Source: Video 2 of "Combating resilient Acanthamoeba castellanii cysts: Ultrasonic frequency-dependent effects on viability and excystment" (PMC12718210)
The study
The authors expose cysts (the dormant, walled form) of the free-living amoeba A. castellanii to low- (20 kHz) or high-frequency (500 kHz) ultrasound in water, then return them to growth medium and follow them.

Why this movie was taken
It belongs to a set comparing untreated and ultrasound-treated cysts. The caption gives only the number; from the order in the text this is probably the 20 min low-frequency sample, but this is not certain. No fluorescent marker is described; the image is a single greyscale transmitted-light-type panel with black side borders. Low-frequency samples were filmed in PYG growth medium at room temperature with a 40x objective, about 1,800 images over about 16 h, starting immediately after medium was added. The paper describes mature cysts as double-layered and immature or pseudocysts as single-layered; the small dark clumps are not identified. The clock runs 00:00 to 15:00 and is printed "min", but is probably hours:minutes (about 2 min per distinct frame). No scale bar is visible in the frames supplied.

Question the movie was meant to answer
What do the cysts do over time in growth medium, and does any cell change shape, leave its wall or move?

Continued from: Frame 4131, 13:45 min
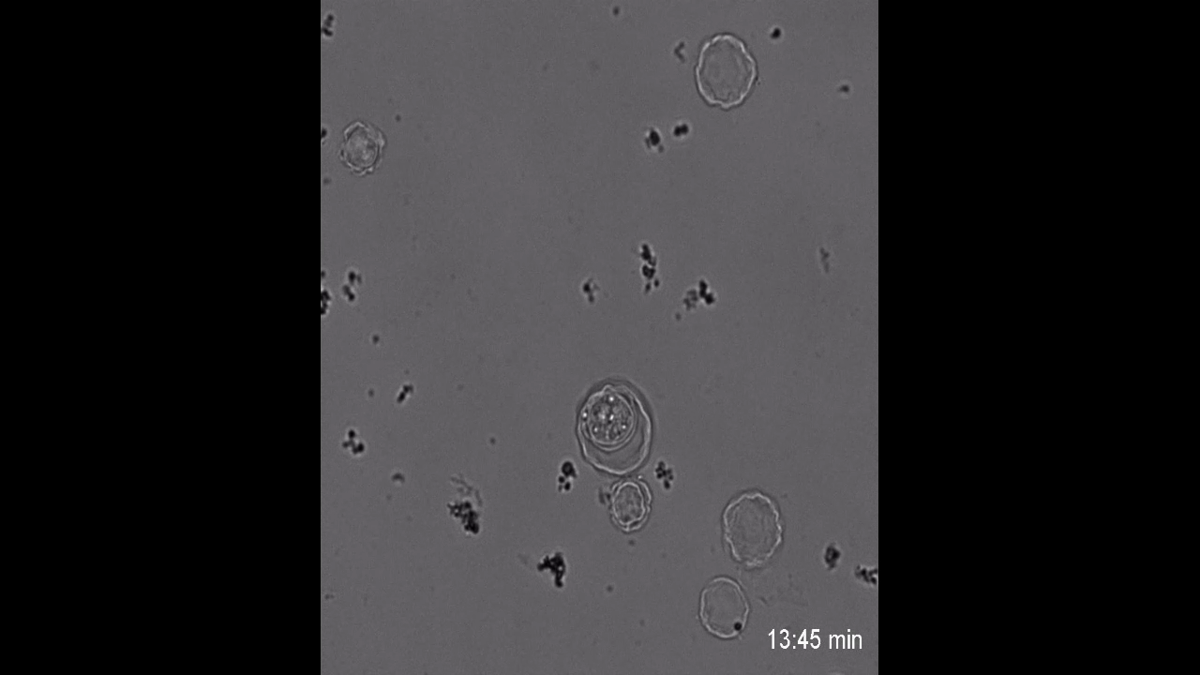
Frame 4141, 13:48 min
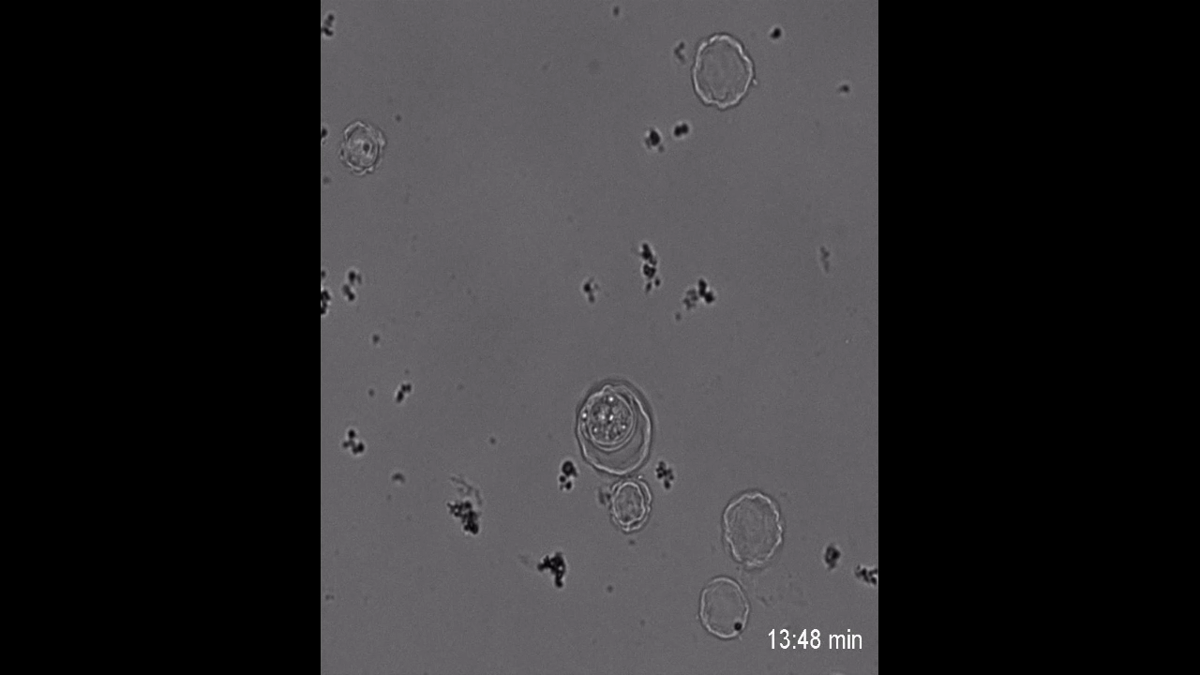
Something inside the small angular cyst changes quickly behind its closed wall: the dark spot, gone at 13:45, is back by 13:48, just off-centre beside a brighter patch. It took about three clock units or less, too quick for a slow build-up of material but easily fast enough for a contractile vacuole refilling. The folded outline keeps its shape, and neighbouring clumps and the large cyst's granules stay equally sharp, so microscope focus is not the cause. One reappearance alone could be a granule moving into view, but it repeats a pattern of filling and vanishing seen through much of the movie, so a living cell is the better reading.

The large double-walled cyst and its small neighbour keep their contents in place. The uppermost pale shell shifts slightly aside with its rim speck now clearer, probably rocking passively. No wall opens and no trophozoite is in view.

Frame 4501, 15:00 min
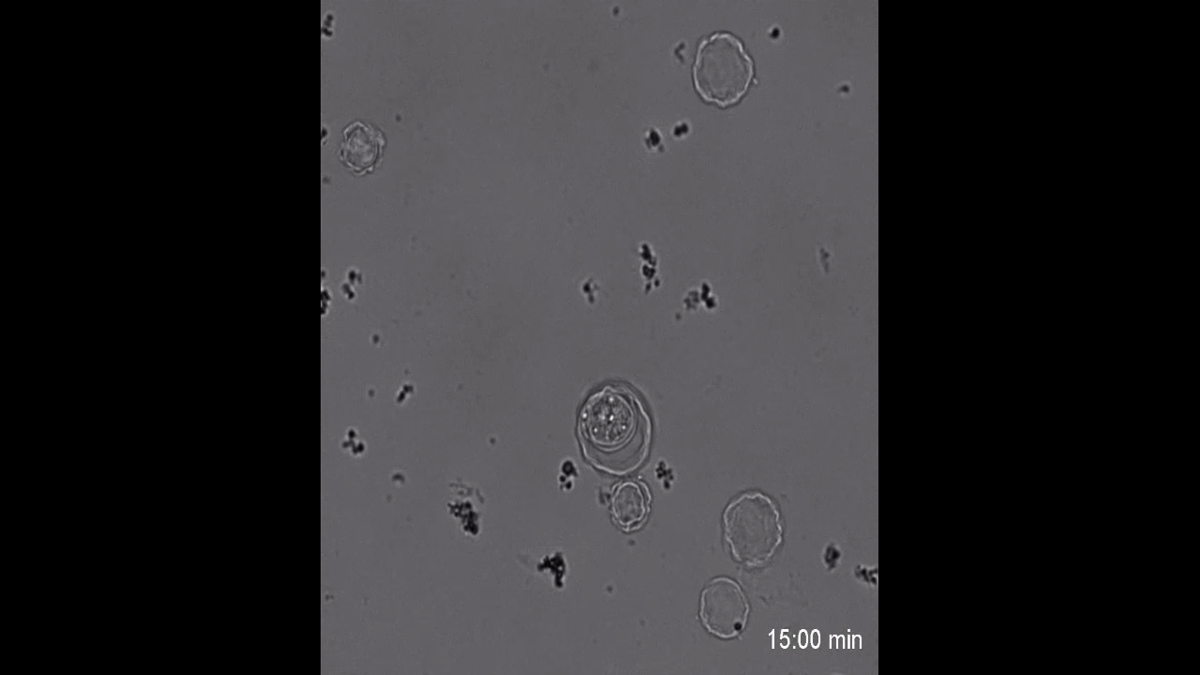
The small angular cyst is still pulsing inside its closed wall and is probably alive. Its dark spot is large by 14:00, small at 14:06, large again at 14:15 and barely visible at 14:18. It then grows through five successive images from 14:21 to 14:33, reaching about a fifth of the cyst's width, its largest in the movie, and is small again by 14:36. It is clear once more at 14:48, faint or absent at 14:51 and 14:54, and gone by 14:57, while the folded outline barely turns. Steady enlargement followed by sudden shrinkage is what a contractile vacuole filling and expelling water would show, and is hard to get from a granule of fixed size. Faster cycles between images would still be missed, so this is not a measured period. The cell pumps but does not open its wall.

The large double-walled cyst keeps its granules and gap in place, its small neighbour its textured contents, and the pale cysts their empty look. The visible cysts therefore show no excystation by 15:00. The visiting trophozoites show that active amoebae were present in the dish, but not where they came from, and stillness alone cannot separate dormancy from death in the other cysts.

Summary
*Acanthamoeba* survives stress as a dormant cell inside a layered wall. In other work, nutrients reactivate a living cyst, whose amoeba opens an ostiole and leaves an empty shell. Here, early movement (00:00-00:33) was mostly whole cysts drifting and rolling; the large double-walled cyst then settled beside a smaller textured one. It kept its granules and the gap beneath its cell body essentially fixed to 15:00, apart from a small early turn. The pale cysts stayed nearly featureless, consistent with shells emptied before filming or with cells that lost their cytoplasm.

The small angular cyst was different. Behind a closed and mostly still wall, a dark spot filled, shrank and vanished again and again (00:12-02:51, 06:33-07:00, once at 09:24, 10:09-11:57, 12:39-14:48), with shifting bright patches between. It was probably a contractile vacuole in a living cell. Active amoebae also crossed the dish: a compact trophozoite at 01:24-01:36, which towed a pale cyst and carried off the folded one; a long, branched one from 03:39 to 04:48; and a probable third from 06:51 to 07:57.

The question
The movie answers this partly. No visible cyst opens, emerges or crawls, and the large cyst and its neighbour look nearly the same at 05:18, 06:57, 10:09 and 15:00. Cysts change position by drift, turning or, as seen at 01:27-01:36, towing by a trophozoite. Amoeboid shape change and movement belong to the trophozoites, all of which entered from outside the view, so none is shown leaving a cyst. One cyst shows internal activity for fifteen clock hours without leaving its wall, so at least one encysted cell probably survived. Excystation may simply be slow: in plain PYG under ordinary air, one study found little even on day 2 (PMC12502773). With few granular cysts, no viability marker and uncertain treatment, the movie cannot separate dormancy from death in the others or show an ultrasound effect.

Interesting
First, the small angular cyst's dark spot is probably a contractile vacuole. Its contents change from image to image while those of the large cyst and its neighbour stay fixed, and from 14:21 to 14:33 the spot grows steadily before shrinking by 14:36. Another movie of the same paper (Video 5) has a walled cyst with similar coming-and-going dark spots. I am fairly confident it is alive, but cannot say whether it is waking or never became fully dormant. Filming every few seconds through focus, with an osmotic shift, would test this: a vacuole's rate should follow osmolarity.

Second, the large cyst's cell body stays pressed to one side of its outer wall and seems to turn with it. It may be anchored at ostioles, or wedged there after shrinking or wall damage. The position is clear, the cause a guess. Wall staining and electron microscopy of treated and untreated cysts would help.

Third, trophozoites move cysts. One towed a pale cyst and left with a folded one between 01:27 and 01:36, and an amoeba in Video 1 of the same paper carries several cysts at once. Active amoebae can thus redistribute shells and confuse tracking of individual cysts or counts per field. Frequent imaging of labelled trophozoites mixed with cysts, with actin inhibition as a control, would show whether adhesion and crawling drive it.

